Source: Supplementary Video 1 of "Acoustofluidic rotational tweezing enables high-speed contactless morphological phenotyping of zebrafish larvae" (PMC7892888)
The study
The authors build a chip in which an electrode transducer on a lithium niobate substrate sends surface acoustic waves into a liquid-filled channel, place living, anaesthetised zebrafish larvae in it, image them on a conventional upright microscope and use the images to measure body and organ shape.

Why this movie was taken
It is part of the basic description of the device. One 5 days post fertilization larva lies in the channel and is seen in greyscale transmitted light, with no fluorescent marker. The larvae are anaesthetised with Tricaine so that they do not swim actively; the imaging liquid also contains a surfactant. No drug or ethanol treatment is mentioned for this movie, and the genotype is not stated. It is a single panel with black bands above and below. A printed label gives the state of the sound; it reads "Acoustics OFF" in the first and last frames. Scale bar 200 µm. No clock is printed; the frame interval and playback speed are not stated.

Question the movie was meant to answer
How do the position, orientation and shape of the larva compare with the acoustic signal off and on?

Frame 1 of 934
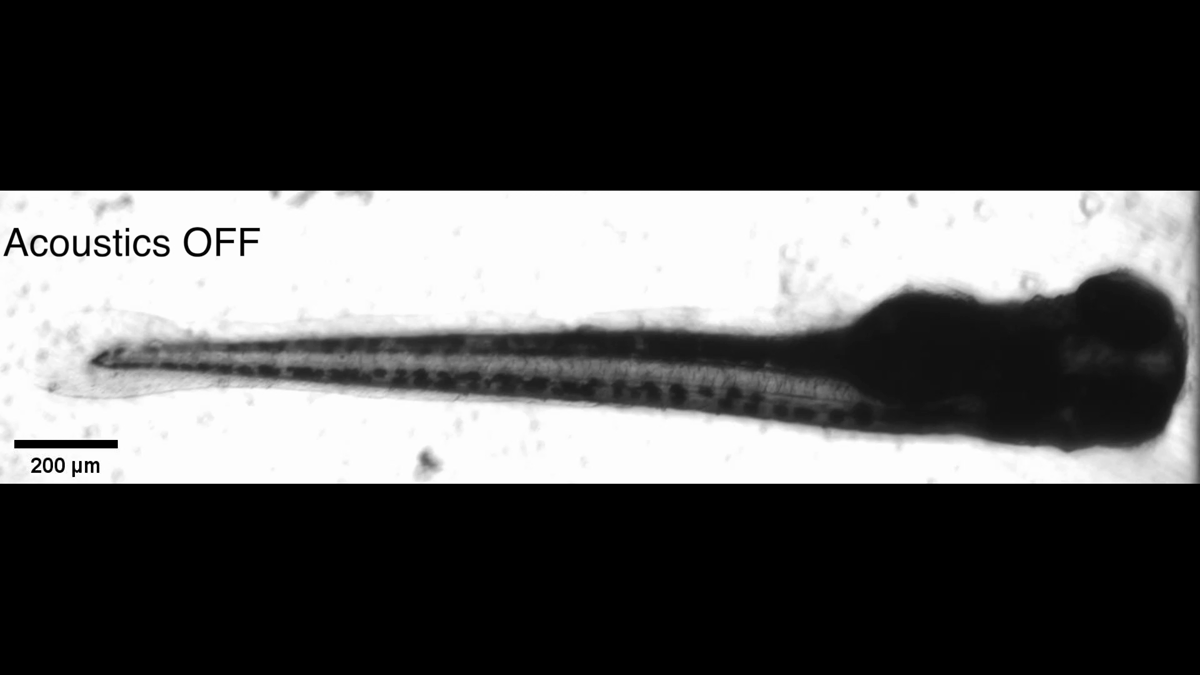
This is a living zebrafish larva at 5 days post fertilization, when the body axis is built and swim muscles, heart and gut normally work. The notochord stiffens that axis: large vacuolated cells press outward against a sheath, making a rod that bends but resists shortening. Here it is the pale strip along the trunk, crossed by fine cell boundaries, with dark patches, probably melanophores, spaced beside it. Muscle blocks normally bend this rod to swim. Tricaine blocks neural sodium channels, so the muscle receives no command; at standard doses zebrafish muscle itself can still contract when stimulated directly (PMC4121177), and the righting reflex is lost within about a minute (PMC8996001). Any later turn or shift is therefore more likely to come from outside forces than from swimming.

With the sound off, the larva lies nearly straight, its thin fin fold spread around the tail tip. It seems partly rolled: an eye bulges from one side of the head, and the swelling behind it on that side is probably the belly, with remaining yolk, gut and perhaps a gas-filled swim bladder. The head and belly transmit too little light for their organs to be separated. By the printed bar it measures about 2.2 mm, short for this age, so I would treat absolute size cautiously. The experiment asks whether sound can move or reorient this passive body without deforming it.

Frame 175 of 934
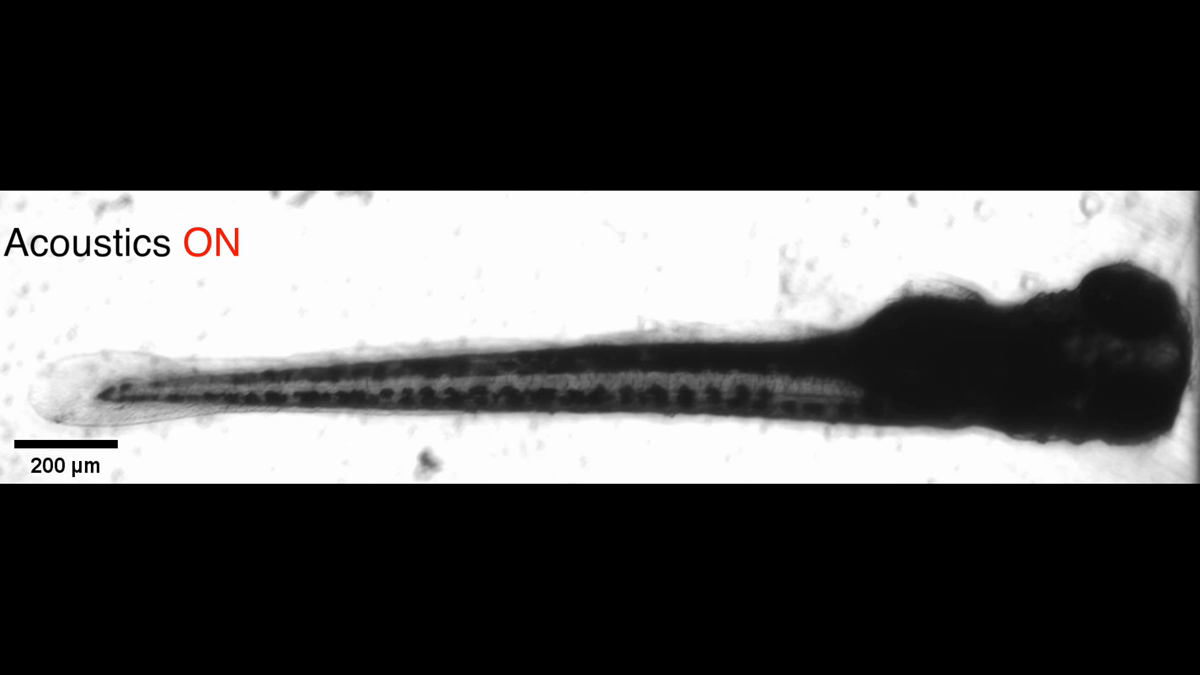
The larva holds its pose through the sound-off stretch, its body drifting only a micrometre or two, yet inside it the circulation changes. A thin line of moving texture, probably blood cells in the dorsal aorta, runs along the belly side of the notochord and travels tailward. It creeps at roughly 0.7 µm per frame until about frame 73, then reaches about 5 µm per frame within some 15 frames, and fine cross-branches between the muscle blocks begin to flicker too. The body's own slow drift does not quicken with it, so faster playback is unlikely. A stronger heart output is the likely source, though the heart is hidden; why it recovered, before any sound, is unknown.

Within a few frames of the sound coming on, at about frame 173, the larva pivots and begins rolling about its long axis. Its tail tip swings roughly 65 µm toward the side opposite the protruding eye, while the head shifts much less, and a translucent pectoral fin starts to show beside the belly. Background particles hold their places, so the animal itself moved. The trunk stays straight, which fits a passive body turned as a unit. Sound probably drives circulating flow whose viscous drag twists the larva, perhaps with direct acoustic force. A startle response is the main alternative, but no C-shaped bend appears and Tricaine should suppress it.

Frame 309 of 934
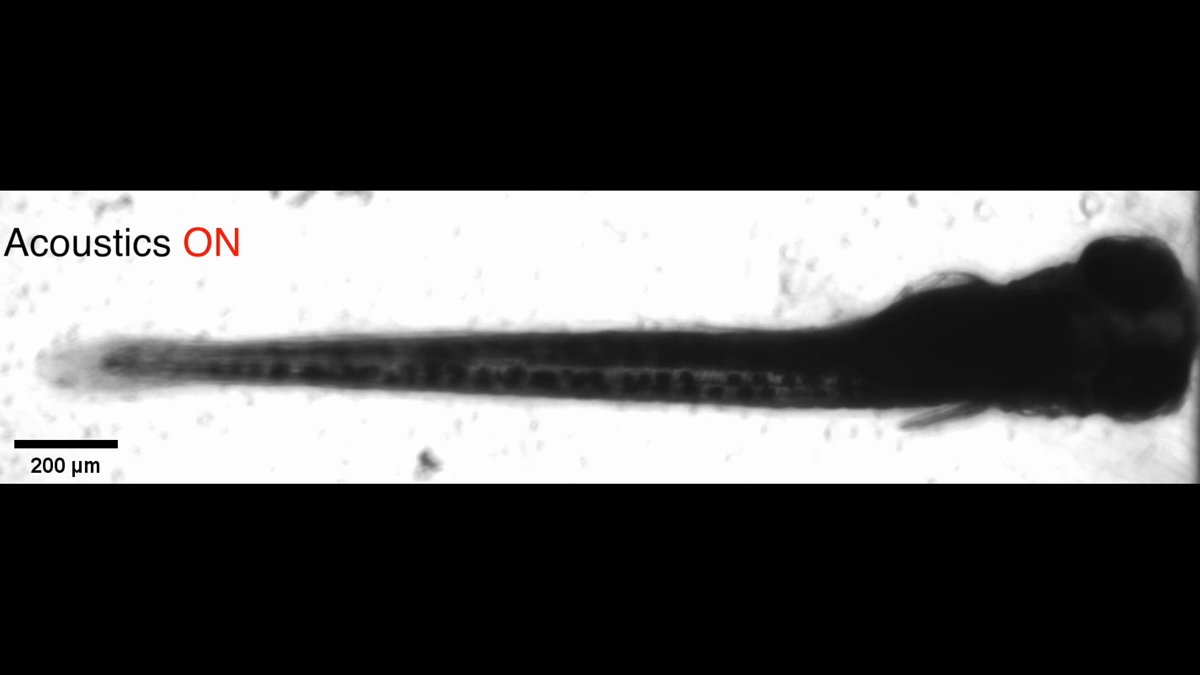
The larva is swung hard at first and then settles into turning over and over about its long axis. In the first two turns the whole body pivots about the head, carrying the rear trunk some 420 µm from one side to the other, and the tail blurs while background particles stay sharp, so it probably leaves the focal plane. By about frame 235 the swing has shrunk to under 100 µm, and the head has shifted about 70 µm across the channel. The animal has probably been drawn to a stable place in the sound-driven flow. The first turns take about 28 frames each, the later ones about 26.

The belly passes from one side to the other, and the two intervening views, each showing both eyes, look different: in one the trunk is uniformly dark, near the other rows of melanophores are in focus. That supports full turns rather than rocking.

The side-on slope of head and back reverses with the belly, so this curve belongs to the anatomy and is not a muscle bend. Sustained rotation without tail beats also weakens the startle explanation; steady torque from acoustic streaming is more likely.

Side-on, the notochord separates from the muscle bands, with the gut ending at a small bump, probably the vent. The dark oval directly beneath the notochord is probably the swim bladder.

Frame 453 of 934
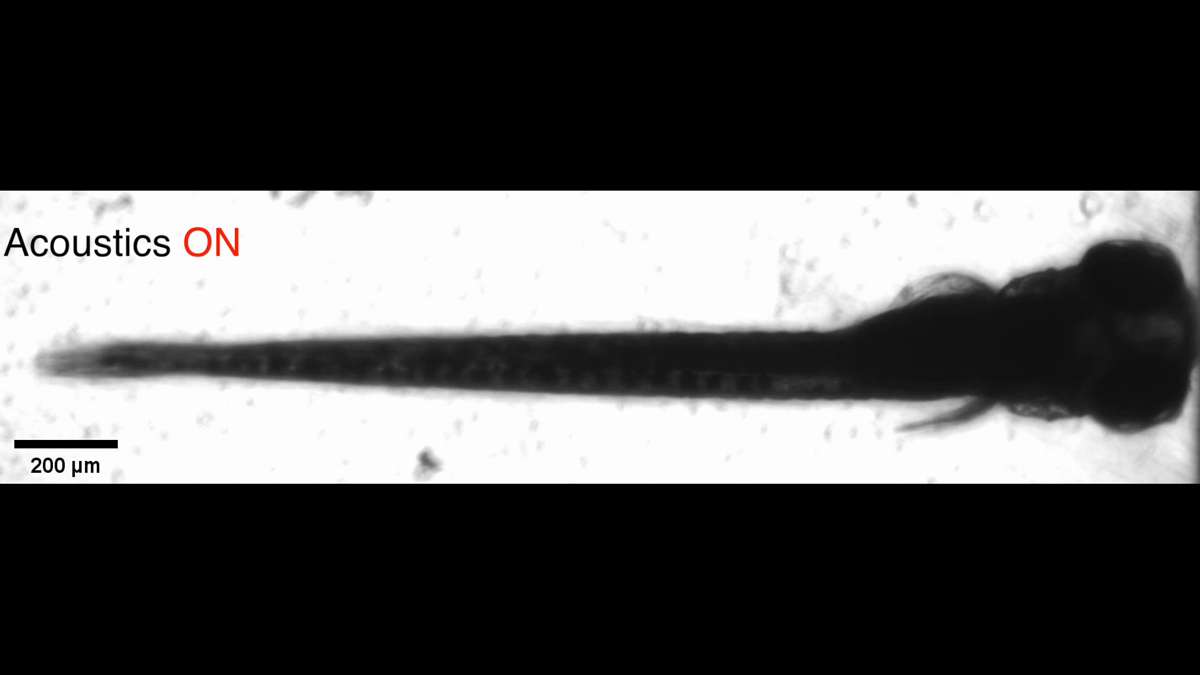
The larva keeps rolling with little change, about six turns since the last note at roughly 24 frames each, slightly quicker than the 26 before it, so acoustic torque and viscous drag are probably close to balance. One turn brings the trunk, belly and head back to almost the same outline, with no lasting bend or swelling. The axis, held by notochord and muscle, therefore tolerates the torque at this resolution; whether the blood flow seen before the sound continues cannot be followed in the turning body.

Paired pectoral fins, probably, now flank the body behind the head and hold the same pose one turn apart. These fins normally beat in slow swimming and stir water over the skin; the lack of any evident stroke fits Tricaine anaesthesia.

The trunk darkens in both views that show two eyes, because light then crosses its full dorsoventral depth, and clears side-on. The two views differ in focus: near one of them the double row of melanophores along the back is sharp. The tail fin fades and thins as the flat fin turns between face-on and edge-on.

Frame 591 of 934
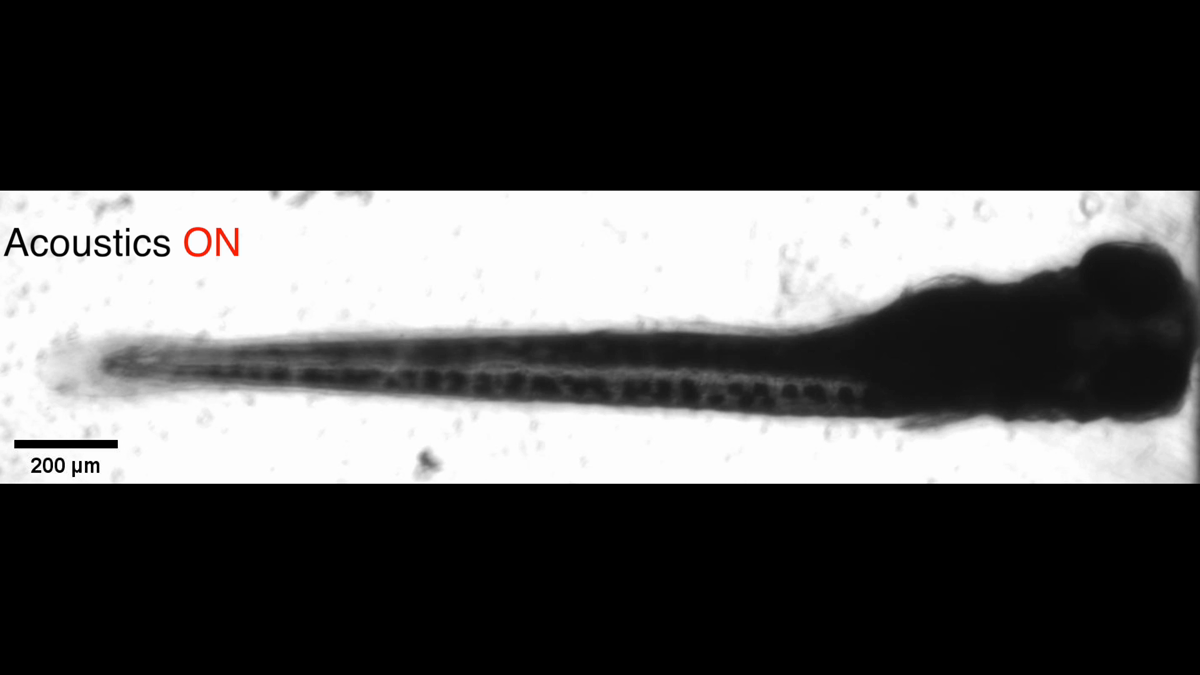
The larva is still rolling in the same direction, with one turn now taking about 23 frames, slightly faster than before. Its tail sways roughly 100 µm side to side with each turn, the head about half as far, and the trunk stays straight. That pattern fits eccentric rotation of a stiff body with a bulky head and belly, not tail beats.

Next to one of the two views that show both eyes, large melanophores along the back come into focus as rounded patches, probably the dorsal stripe. Their arrangement looks similar one turn earlier, so there is no evident redistribution of pigment at this resolution. Sharp focus suggests that the back is then nearer the objective, but it shows only which depth is in focus, so which face is uppermost stays a guess.

Side-on, a small round structure behind the eye is probably the otic vesicle. Its hair cells normally help drive righting, in larval zebrafish through a slight bend near the swim bladder that sets gravity against buoyancy (PMC10006170). No such correction is evident, consistent with anaesthesia.

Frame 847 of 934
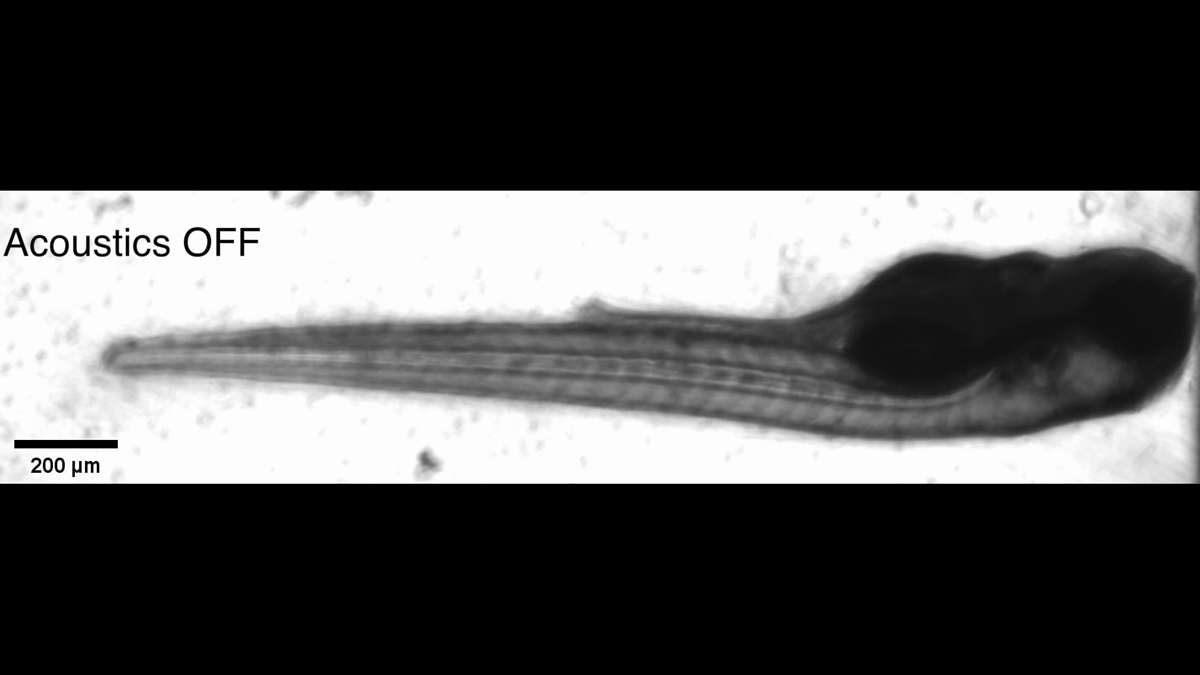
The larva has made about eleven more turns since the last note, at a steady 22 to 23 frames each, and the sound has just gone off with it side-on, belly to one side and tail in line with the trunk. The fast roll stops almost at once: in the two frames around switch-off its motion falls several-fold, though it is not yet fully at rest. That fits a passive animal at a scale where viscous drag outweighs momentum, so when acoustic torque ends the turning ends with it. Its pose differs from the partly rolled one at the start, and Tricaine leaves no active righting.

The notochord runs unbroken between muscle bands, and the muscle segments remain regular, so many turns have left no gross deformation. Finer injury, heartbeat and survival remain untested here.

The dark oval lies directly beneath the notochord, as an inflated swim bladder would, and gas scatters transmitted light strongly, although gut or pigment may add to the darkness. The gut tapers back to the probable vent.

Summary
A 5-day larva's notochord, a rod of pressurised cells flanked by segmented muscle, keeps the trunk straight but lets it turn as a unit. Tricaine blocks neural sodium channels, silencing swimming and righting, so outside forces set the pose. The larva lay still and partly rolled until about frame 173, but its blood flow, probably in the dorsal aorta, quickened at least fivefold from about frame 73, before any sound. When sound came on it swung widely for about two turns, then rolled steadily about its long axis, about 28 turns in all. Each turn took about 28 frames at first, 26 by frame 300, and 22–23 from mid-movie on. Acoustic streaming probably supplied the torque, balanced by viscous drag, though direct acoustic force may contribute and flow was not visualised. The tail swayed with each turn without swimming bends, as in eccentric rotation of a stiff, front-heavy body. Sound went off at about frame 846 with the larva side-on; the fast roll stopped within a few frames, then it crept on slowly in roll until the end. Real times are unknown because no clock is given.

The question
With sound off, the larva holds its place and pose (frames 1 to about 171). With sound on, it shifts about 70 µm across the channel and then stays there, while its orientation cycles through side, back and belly views and the tail sways by about 100 µm. After sound-off it is side-on (frame 847), then rolls slowly toward a partly rolled pose close to its starting one, slowing as it nears it (frames 871 to 933), though the head remains about 40 µm from its first position. Its outline changes because different faces are viewed; the trunk shows no lasting bend or gross deformation. The movie answers clearly for position and orientation, but partly for shape, since silhouettes cannot exclude small strains. One larva without a repeat cannot show reliability, but a companion movie of a 5-day larva turns faster at each higher drive voltage, which supports sound as the source of the torque.

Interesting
First, tailward blood flow rises from about 0.7 to 5 µm per frame while the sound is still off. The body's drift does not quicken, so I doubt a playback change, and the rise is fairly certain. Recovery of heart output from handling or anaesthesia is a guess; standard Tricaine had only a marginal effect on heart rate in other larvae (PMC8996001). Flow after sound-off could not be measured in the moving body. Imaging the heart before, during and after sound would test whether sound alters it.

Second, the passive larva creeps back toward its starting roll. Gravity and buoyancy acting on a body with a gas-filled swim bladder may give it a preferred resting angle, or wall contact or residual flow may set it. No active righting is evident. Releasing anaesthetised larvae from several angles, with bladders inflated and deflated, would separate these.

Third, the larva turns about 17% faster by mid-movie than at about frame 270. Sound may warm the liquid and lower its viscosity; a shift in the channel is an alternative. The speed-up is fairly certain if the frame rate is constant, the cause a guess. Thermometry and tracer beads at constant power would test it. The 2.2 mm length, against about 4 mm used as the 5-day standard in another study (PMC7719691), suggests a scale error, so all micrometre values here share that doubt.

